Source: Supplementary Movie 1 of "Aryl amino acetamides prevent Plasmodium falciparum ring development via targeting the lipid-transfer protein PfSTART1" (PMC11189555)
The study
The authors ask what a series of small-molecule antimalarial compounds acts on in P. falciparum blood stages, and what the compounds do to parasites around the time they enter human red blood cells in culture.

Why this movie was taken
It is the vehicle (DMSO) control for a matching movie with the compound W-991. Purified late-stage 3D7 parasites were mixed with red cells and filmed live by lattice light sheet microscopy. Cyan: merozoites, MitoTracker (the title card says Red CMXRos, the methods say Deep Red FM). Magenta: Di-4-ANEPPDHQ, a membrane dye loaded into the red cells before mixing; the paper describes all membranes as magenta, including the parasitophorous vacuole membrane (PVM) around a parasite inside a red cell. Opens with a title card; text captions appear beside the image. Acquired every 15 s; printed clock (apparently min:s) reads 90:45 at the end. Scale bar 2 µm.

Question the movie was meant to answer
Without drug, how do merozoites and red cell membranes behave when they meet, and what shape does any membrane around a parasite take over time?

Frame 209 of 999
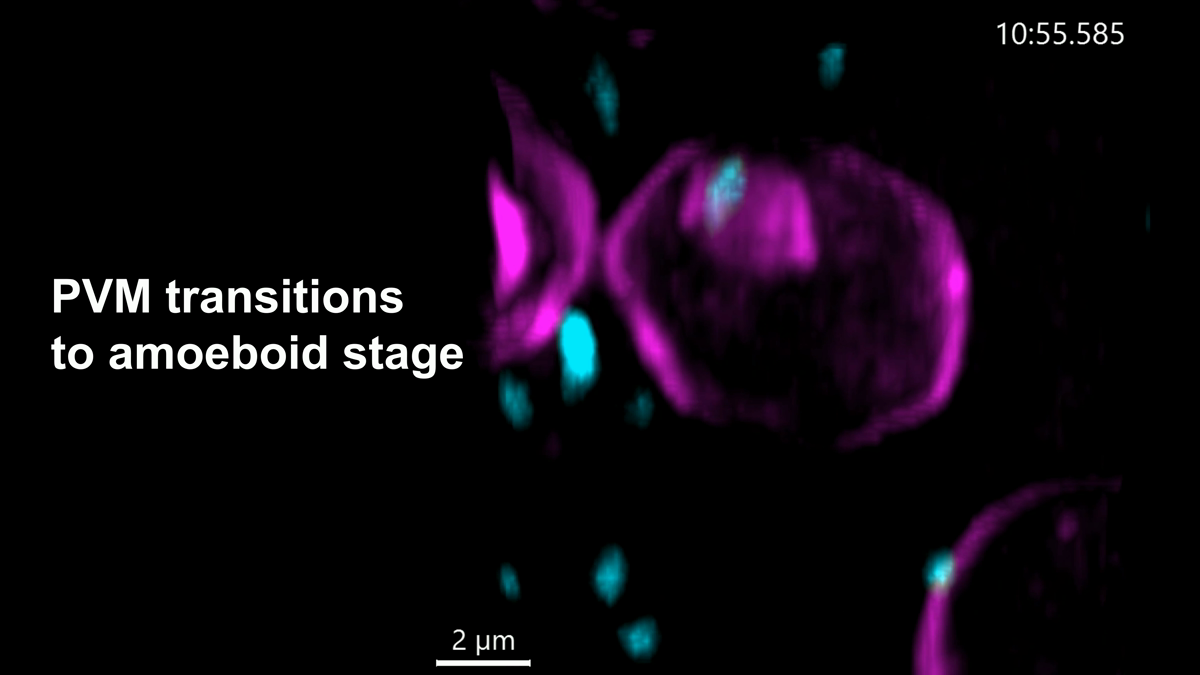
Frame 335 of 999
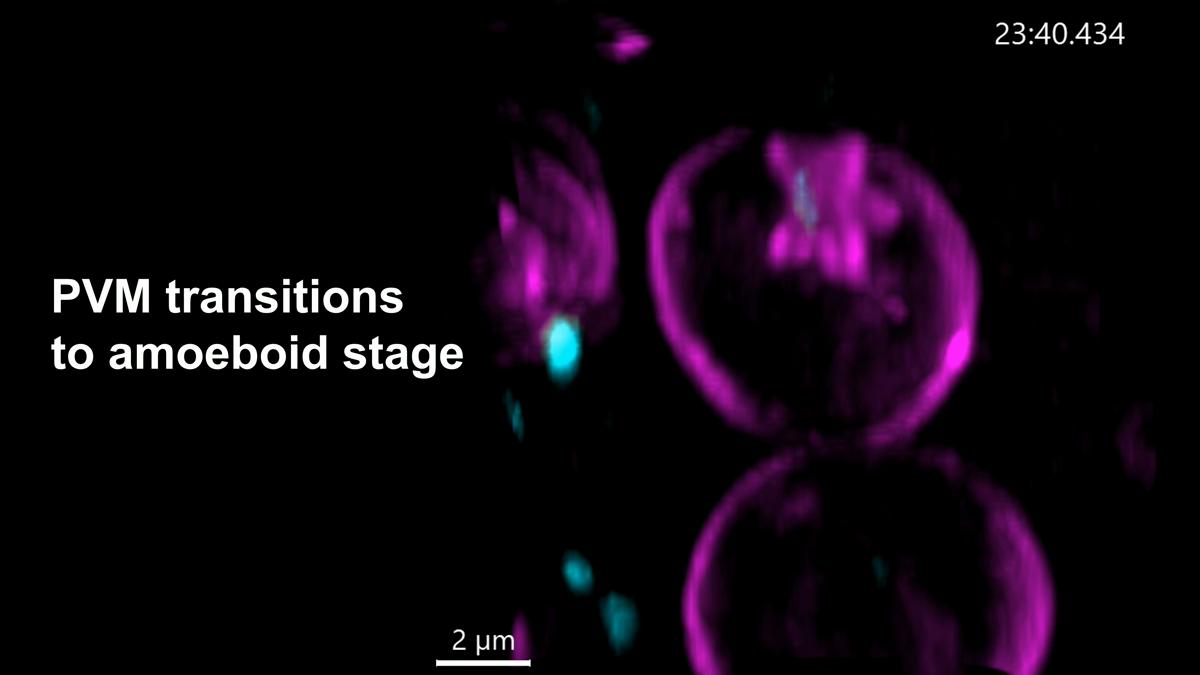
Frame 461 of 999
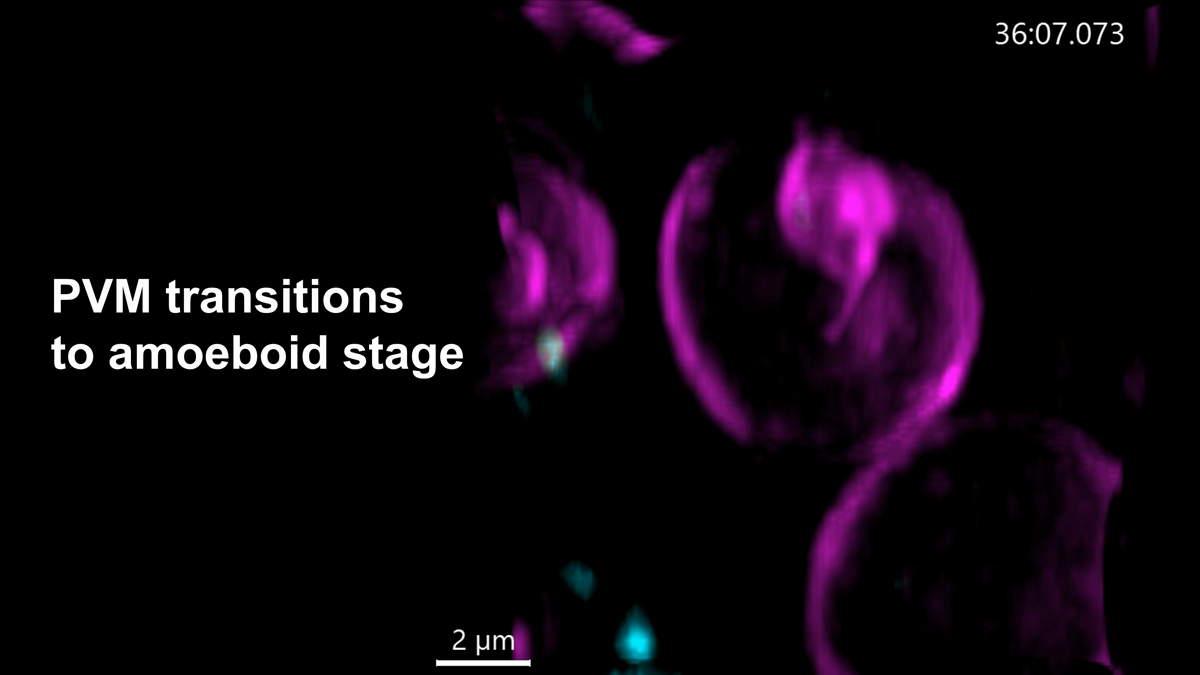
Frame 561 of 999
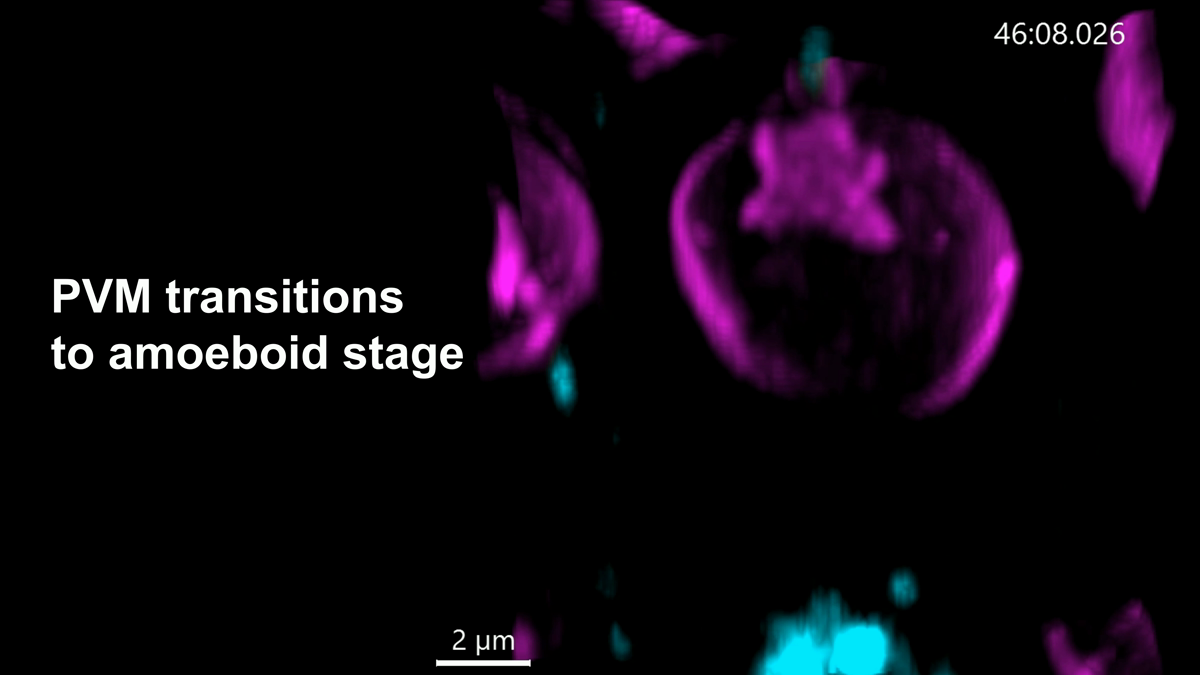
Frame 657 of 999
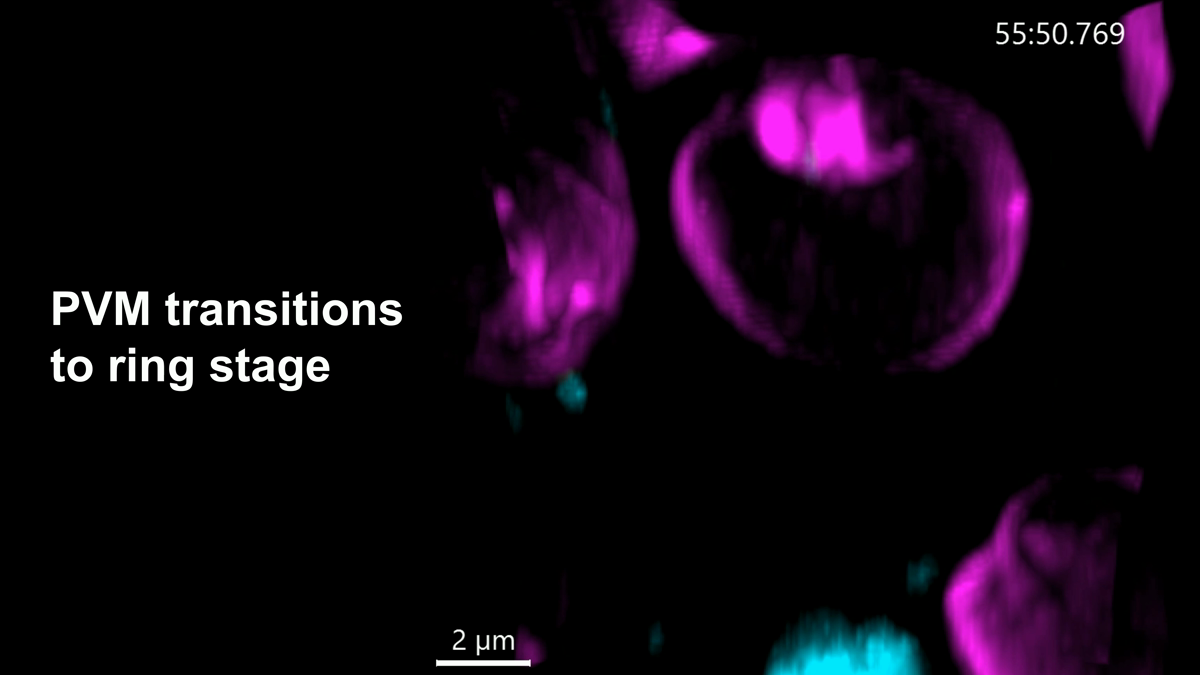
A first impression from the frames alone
Host recovery differs: two red cells smooth out within about 10 minutes, but the one with a persistent docked merozoite stays ridged. Seen: the invaded cell crumples by 1:31 and is largely smooth by 8:48. A third cell is spiked by 47:02 and smooth by about 56:45. The neighbour crumples between 12:44 and 13:03 with a merozoite at its edge, and both parasite and ridges remain at 90:45. Established: echinocytosis around invasion is normally transient, and blocked entry can still trigger it. Inference: unfinished entry could leave an open or continuing stimulus (leaking junction, continued calcium entry, unresolved rhoptry material) that prevents recovery, so recovery may depend on resolving the contact. The cell is partly outside the field and began as a folded crescent, so it may simply be a deformed cell.

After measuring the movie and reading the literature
Red cell stays misshapen beside a stuck parasite
One partly visible red cell changed shape suddenly while a malaria parasite sat on its edge and was still altered over an hour later, but it was never clearly spiky, it shifted back and forth, and slow recovery after blocked invasion was already published.

The claim: two red cells smooth out quickly, but a neighbour with a merozoite stuck on it stays ridged, so recovery may depend on resolving the contact. It rests on one docked cell. The comparison it needs, many docked, detached and entered cases plus folded cells without a parasite, cannot be made from these files.

What is seen: the neighbour changes within one time point at about 13 min, after a merozoite settles on its lower rim. The merozoite can be followed to the end, mostly touching and not clearly entering, though projected overlap rises late. The invaded cell loses its spicules by about 8-10 min. The third cell takes 13-14 min rather than 10.

What speaks against the claim: an edge measure that catches both spiked cells (0.231 and 0.146 um) gives only 0.03-0.09 um on the neighbour after its change, 0.018 before. The visible rim is not spiky; altered inner bars and sheets persist. Texture falls instead of rising. At 40-49 min, with the merozoite still attached, the cell again resembles its earlier self (median similarity 0.85 against 0.89 before), then departs again (0.63 at the end). It also flips reversibly between time points, and two or more later steps rival the onset. At onset it simultaneously moves into contact with the invaded cell. It began folded and is cut by the volume edge. A tilting, folded cell could do much of this, though a jump of the whole field at onset is not supported.

The W-991 movie has no docked merozoite in the frames viewed. Its one invaded host is still spiked at 27-40 min, so entry alone does not guarantee fast recovery, with drug as a confounder.

The paper does not report this. Fig. 7 and Supplementary Fig. 6, both viewed, concern vacuole shape in this experiment, and searched passages of text, supplement and reviews add nothing on recovery.

The central idea is already in print. Weiss and colleagues reported that when RON2 or R1 peptide blocks entry, echinocytes often fail to recover even after 30 min, and suggested misplaced rhoptry material as the reason. Untreated parasites also fail sometimes, 13 of 333 events, and typically stay attached. What is left is one ambiguous case without inhibitor.

My reading: a stalled invasion disturbing a folded cell, about 45%; a moving folded cell with coincidental contact, about 40%; unseen second entry, 10%; artefact, 5%. Cause and mechanism are untested.

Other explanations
(a) About 40%: a folded, mobile cell at the volume edge tilting or moving, with coincidental merozoite contact. For: folded from frame 101; cut by the edge; reversible flips such as 591-593-597; onset together with a shift into the invaded cell. Against: similarity stays 0.71-0.99 for the first 13 min, then has a lower median.
(b) About 10%: an unseen second merozoite entered this cell out of plane. For: compact magenta body about 1 um inside at 68-80 min. Against: no cyan in it (not decisive, as cyan also fades in the known parasite); a fold looks the same.
(c) About 5%: display or sampling artefact. About 3 movie frames repeat each time point; this cannot by itself make a lasting change. Against a whole-field jump at onset: top object's step is ordinary. Weak later correlation with that object leaves some shared drift possible.
Dye or light damage as a general cause: against, the 2 other reacting cells smooth out in the same field.

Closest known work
Nearest: PMC4344246 (Weiss 2015), opened. Same: when RON2 or R1 peptide blocks entry, echinocytes often fail to return quickly to shape, even after 30 min; misplaced rhoptry material proposed; delayed recovery after AMA1 knockdown recalled, with a suspected resealing defect; normal recovery 5-10 min. Left as new: only that it may occur without inhibitor and last about 78 min, in one ambiguous cell.
PMC7644091, opened. Same: in DMSO controls 13/333 events (4%) fail, and ejected merozoites typically stay attached. Differs: 10 min films; no long recovery in passages read.
PMC8206130, opened. Lattice light sheet; transient echinocytosis, also triggered without entry under R1 or cytochalasin D. No recovery-versus-docking comparison in passages read.
PMC11441699, opened. RON11-deficient merozoites stay attached and cause echinocytosis; host recovery not in passages read.
PMC8184214, opened. Tests echinocytosis elicited by attached merozoites with CD55 blocked; recovery not in passages read.

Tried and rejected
Whole-cell contour roughness: fails where cells touch or are clipped. First merozoite track: lost its target, replaced. High-frequency texture of the neighbour: falls at 13 min (about 0.30 to 0.22), opposite to ridging. Edge residual: kept; positive on two visibly spiked cells. Reading of frame 593 as a lasting second change: rejected, it reverses by frame 597. Whole-field jump at onset: not supported. Movie 2 judged by eye only.

